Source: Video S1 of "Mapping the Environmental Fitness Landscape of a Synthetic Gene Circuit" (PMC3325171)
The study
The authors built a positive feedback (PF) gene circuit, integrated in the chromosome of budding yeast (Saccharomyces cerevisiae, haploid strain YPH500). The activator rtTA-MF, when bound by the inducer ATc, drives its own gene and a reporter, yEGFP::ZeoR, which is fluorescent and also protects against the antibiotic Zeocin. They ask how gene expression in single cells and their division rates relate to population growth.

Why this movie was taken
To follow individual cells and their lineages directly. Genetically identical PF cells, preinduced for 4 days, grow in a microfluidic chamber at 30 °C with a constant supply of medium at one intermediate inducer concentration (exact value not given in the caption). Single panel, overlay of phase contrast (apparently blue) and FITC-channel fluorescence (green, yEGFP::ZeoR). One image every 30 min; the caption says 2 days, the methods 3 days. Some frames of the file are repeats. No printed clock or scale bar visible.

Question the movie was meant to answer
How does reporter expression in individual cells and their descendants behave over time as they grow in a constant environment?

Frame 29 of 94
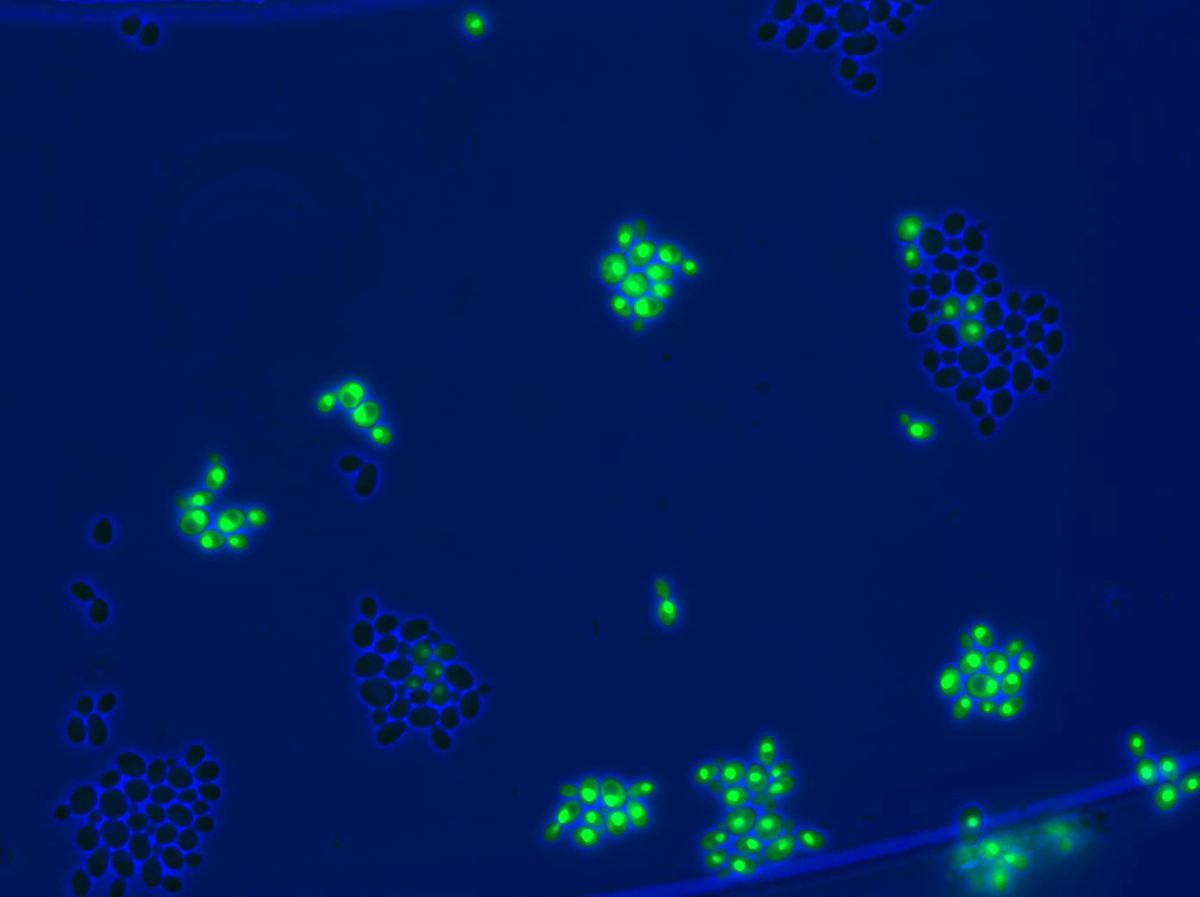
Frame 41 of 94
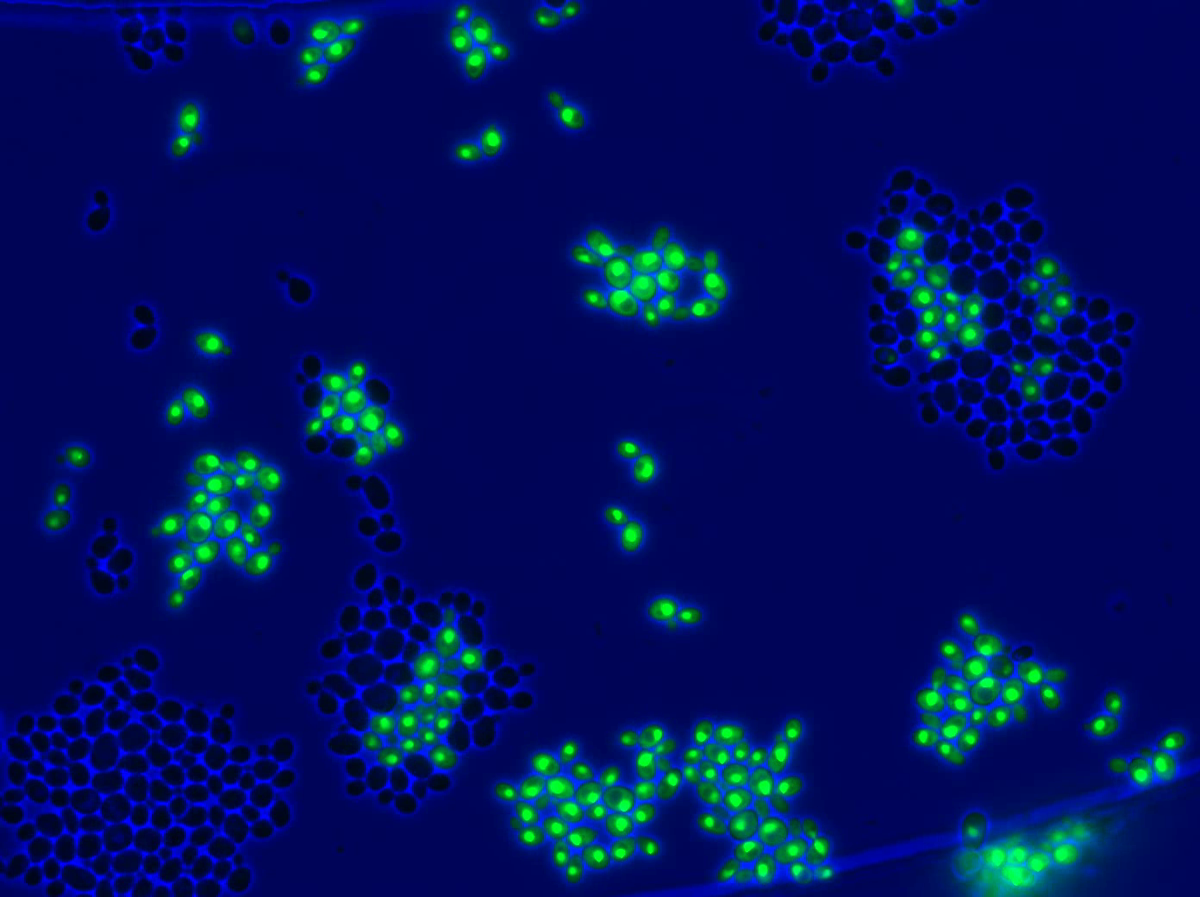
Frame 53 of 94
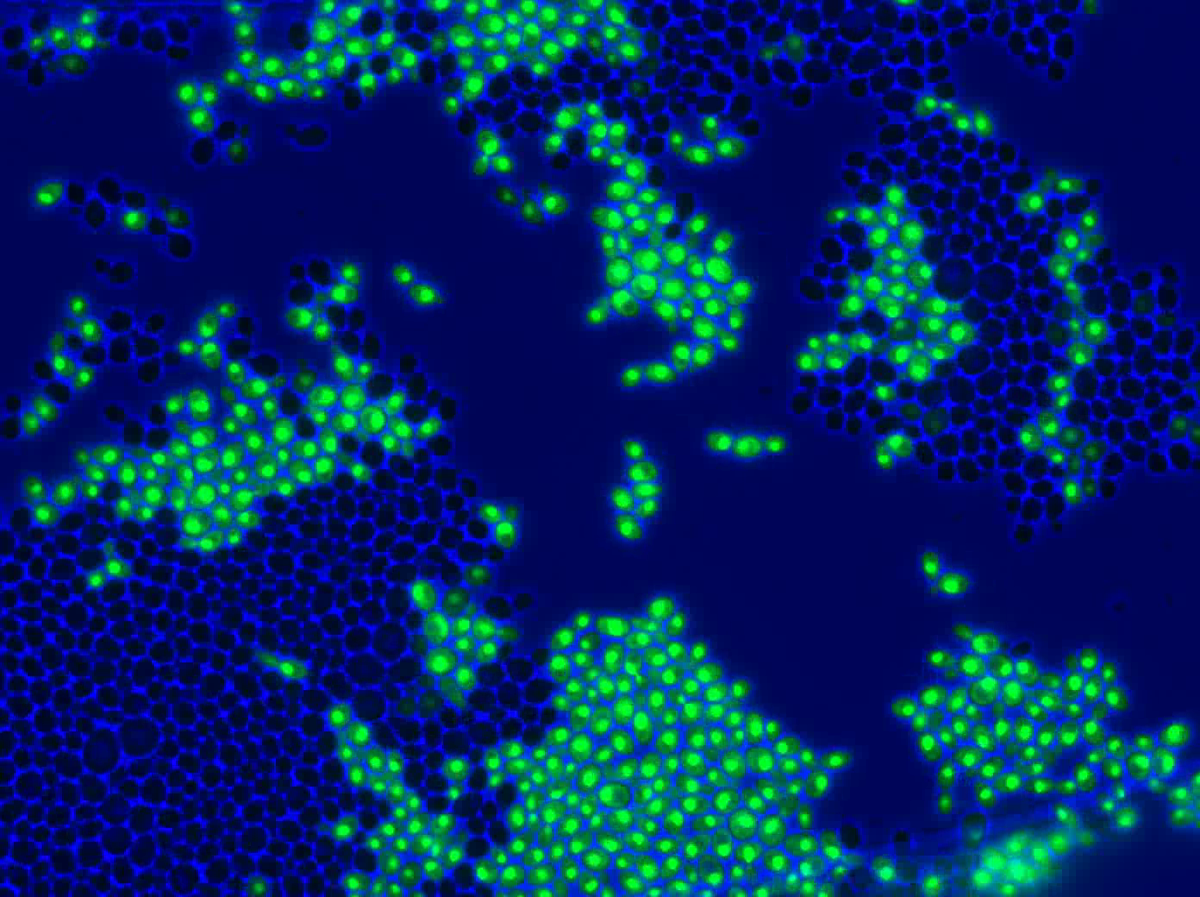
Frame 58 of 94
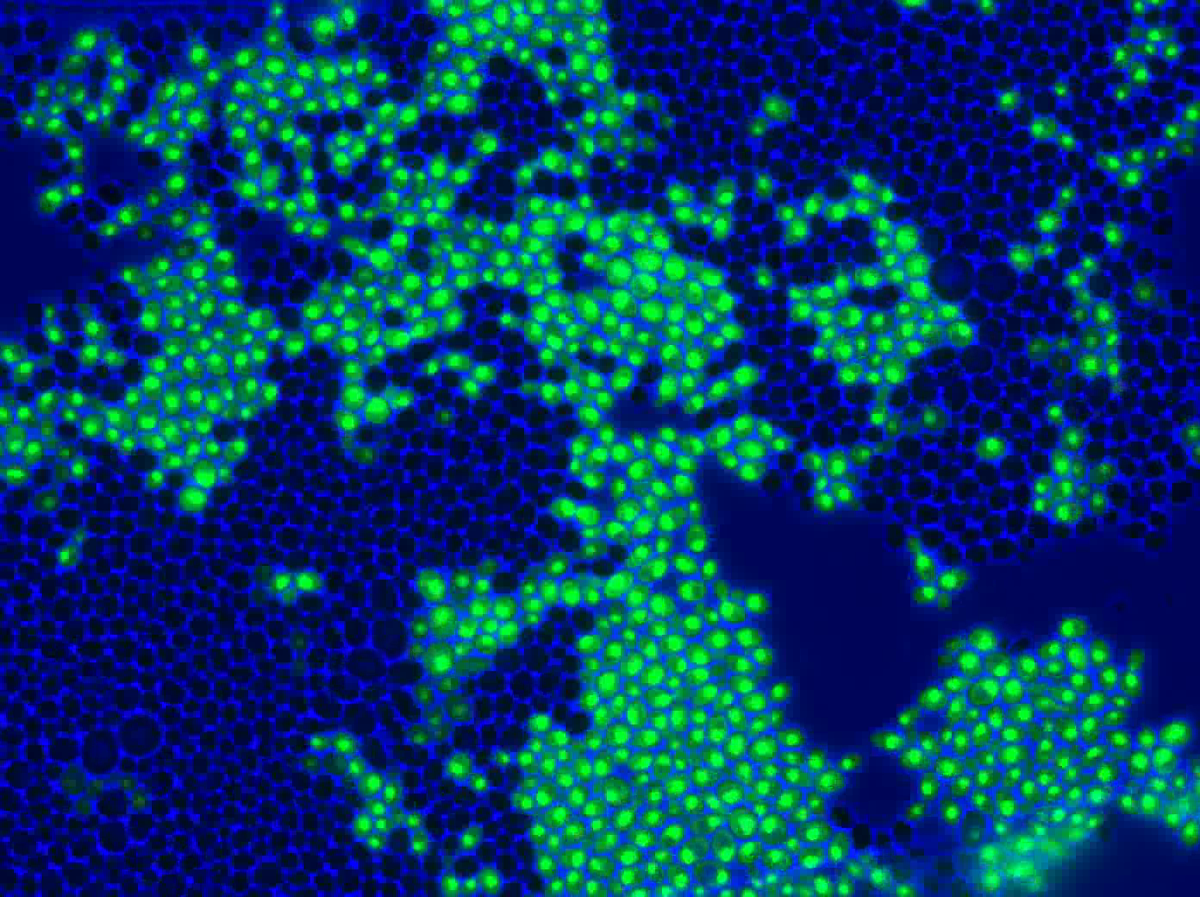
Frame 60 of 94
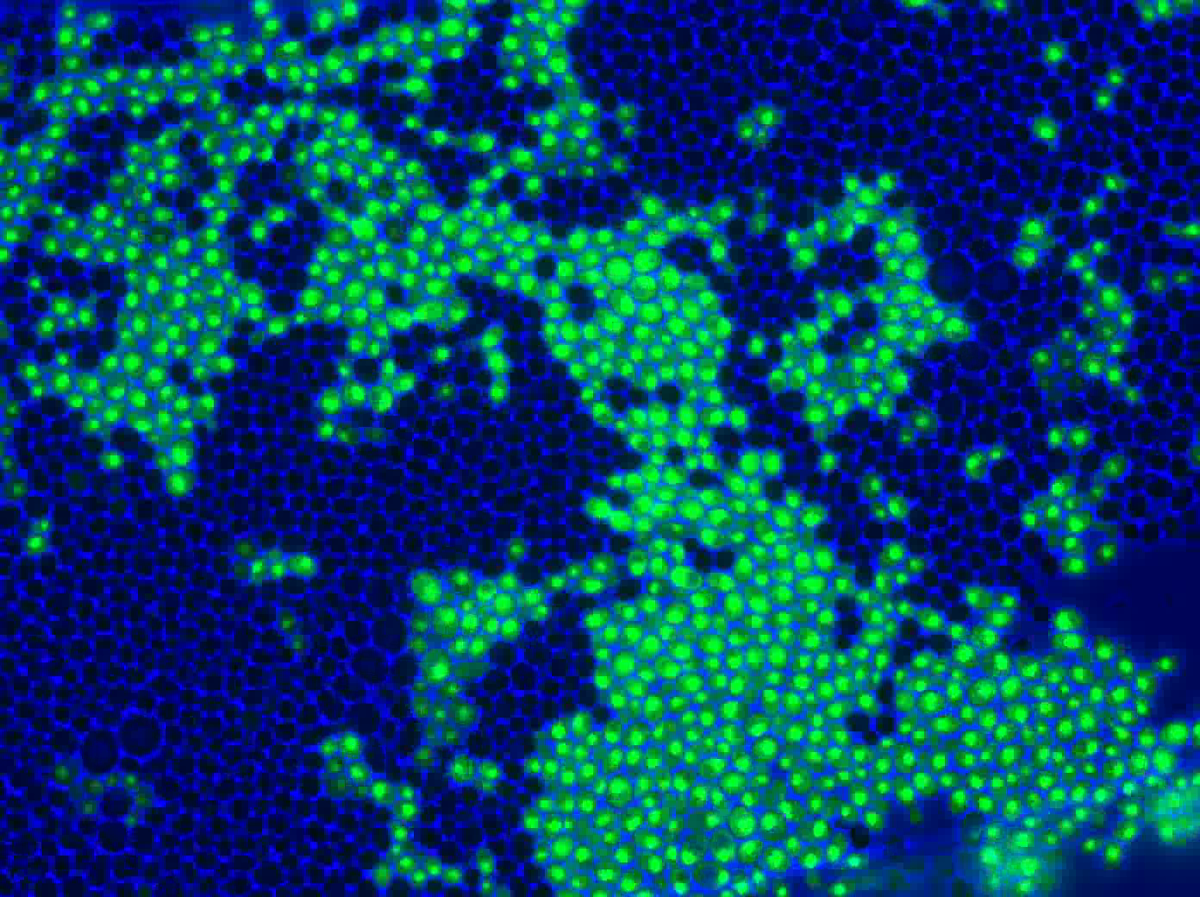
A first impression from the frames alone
Cells look smaller once the chamber is packed, apart from a few giants. Seen: at the same close-up scale, ordinary ON and OFF cells in free colonies (to about frame 48) look clearly wider than those in the packed sheet (about frames 66-94). The interior of the large OFF colony already looks finer-grained before confluence. The notes do not mention this. Known: confined yeast can build up growth pressure that slows growth, and nutrient limitation also reduces cell size. Inference: pressure or local depletion may mean the environment is not constant after confluence. Slower growth would dilute rtTA less and could shift the switching threshold. Tilted or overlapping cells, or an age mix with more small daughters, could also explain it.

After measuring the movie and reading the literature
Packed yeast sit closer; video compression exaggerates shrinkage
Once the chamber fills, fluorescent yeast cells sit about one-tenth closer together and the sheet appears to spread more slowly, but much of the striking 'smaller cells' look comes from video compression, and whether single cells really shrink is not settled.

Some necessary tests cannot be run: the raw images, chamber height, pressure and nutrient level are not available, and there is one movie. Two results also count against the reader's broad claim. OFF-cell windows show no clear late change in spacing, and cells facing open space keep their size to frame 52, with a later dip no larger than mild recompression gives.

The reader saw ON and OFF cells look smaller in the packed chamber. Median phase area does fall, from 245 px at frame 45 to 129 at 80, in both states. But the phase image sits in the blue channel, which breaks into blocks late in the movie. Recompressing clean frame 45 alone lowers its median to 160-202 px. Much of the apparent shrinkage is therefore display.

A smaller effect survives. Spots of neighbouring ON cells draw closer, from 27.3 px (n=166 spots) to 24.2 px (n=309), starting about frames 58-60 when gaps close. All 25 of 25 frames from 70 on lie below the early median. The same measure is unchanged by recompression, and viewing frames 58-60 through late patch shapes does not reproduce it; it levels off after about frame 70. Closer spacing is not the same as smaller cells: outlines of spaced ON cells fall only about 8%, with one reversal and no change in the final upper quartile. Gap closing may suffice.

Two of two giants followed grew to about twice their area while neighbours measured smaller. This excludes a zoom change. They were already enlarging in the free colony, so crowding need not be the cause. Known growth of mother cells with time is the plain inference; age was not traced.

Expansion also seems to slow. In-plane divergence was 0.033-0.080 per frame in 5 of 5 pairs at frames 60-68 and below 0.03 in 10 of 12 pairs at 70-92, forward and backward tracking agreeing closely. Residual motion is large. Pressure, depletion or escape out of plane would each give this; none was measured. Tilting is not supported. A shifted switching threshold is untested.

The source paper uses the movie for switching and lineage statistics. The text passages, Text S1 section 11 and Fig. S12C, the only plot of these data, contain no size or density analysis; Figs 2, 4 and 6 do not show the movie. The nearest paper opened, PMC11323793, already shows nutrient-limited expression in a crowded, perfused yeast monolayer. What is left is a single-field time course of ON-cell spacing, and a caution about reading cell size from compressed video.

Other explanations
Gap closing with cells unchanged: fits spacing falling more than outlines; against, spacing continues to fall after coverage (26.4 at 58-60 to 24.7 at 68-72) and outlines fall a little. About 40% as sole real effect.
Growth pressure: fits timing and slower expansion; no pressure or wall read-out; untested. About 30%.
Nutrient depletion: fits slower expansion; no gradient or medium measurement; untested. About 25%.
Tilting on end: predicts only the major axis shortens; both fall (minor 16.5 to 14.6, major 22.3 to 21.1, frames 48-60), within codec effects. About 10%.
Stacking or escape out of plane: would reduce spacing and divergence; dim blurred green cells late allow it; untestable at this quality. About 25%.
More small buds or daughters: could shorten spacing; untested, about 20%.
Codec or patch-shape artefact in ON spacing: tested, not supported.
Zoom change: rejected. Likelihoods overlap.

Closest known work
Nearest: PMC11323793 (opened, passages): perfused yeast monolayer for 50 h; when cells crowd, guanine limitation changes Imd2 expression; most confluent cells still divide and spill out. Same: constant perfusion, environment stops being constant once packed. Differs: no spacing or size curve in the passages read.
PMC11809470 (opened, passages): yeast in a confining chamber, growth-induced pressure, constrained volume, rising dry-mass density. Differs: pressure imposed and measured.
PMC6624017 (opened, passages): 4.5 um-high yeast monolayers with glucose gradients and lost growth away from the inlet. Differs: engineered gradient.
PMC3493551 (opened, passages): mother size grows with time, relevant to giants.
PMC7822021 (opened, passages): states pressure affects growth rate.
Left as new: only a time course of ON-cell spacing and apparent expansion through confluence in this one field, with a codec control.

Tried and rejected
Raw phase-area trend as a size measure: recompression reproduces much of it. Spectral wavelength in OFF windows: noisy, no late trend. Tilting by axis ratio: not supported. Coarse linear flow fit replaced by a quadratic fit with synthetic controls (stopped on an indexing error after the last full group) and forward/backward check. Continued tightening to the end: rejected, levels off after about frame 70. 'Giants are founders': dropped, they become distinct near frame 40. Searches on packed-yeast size and jamming gave no direct match.

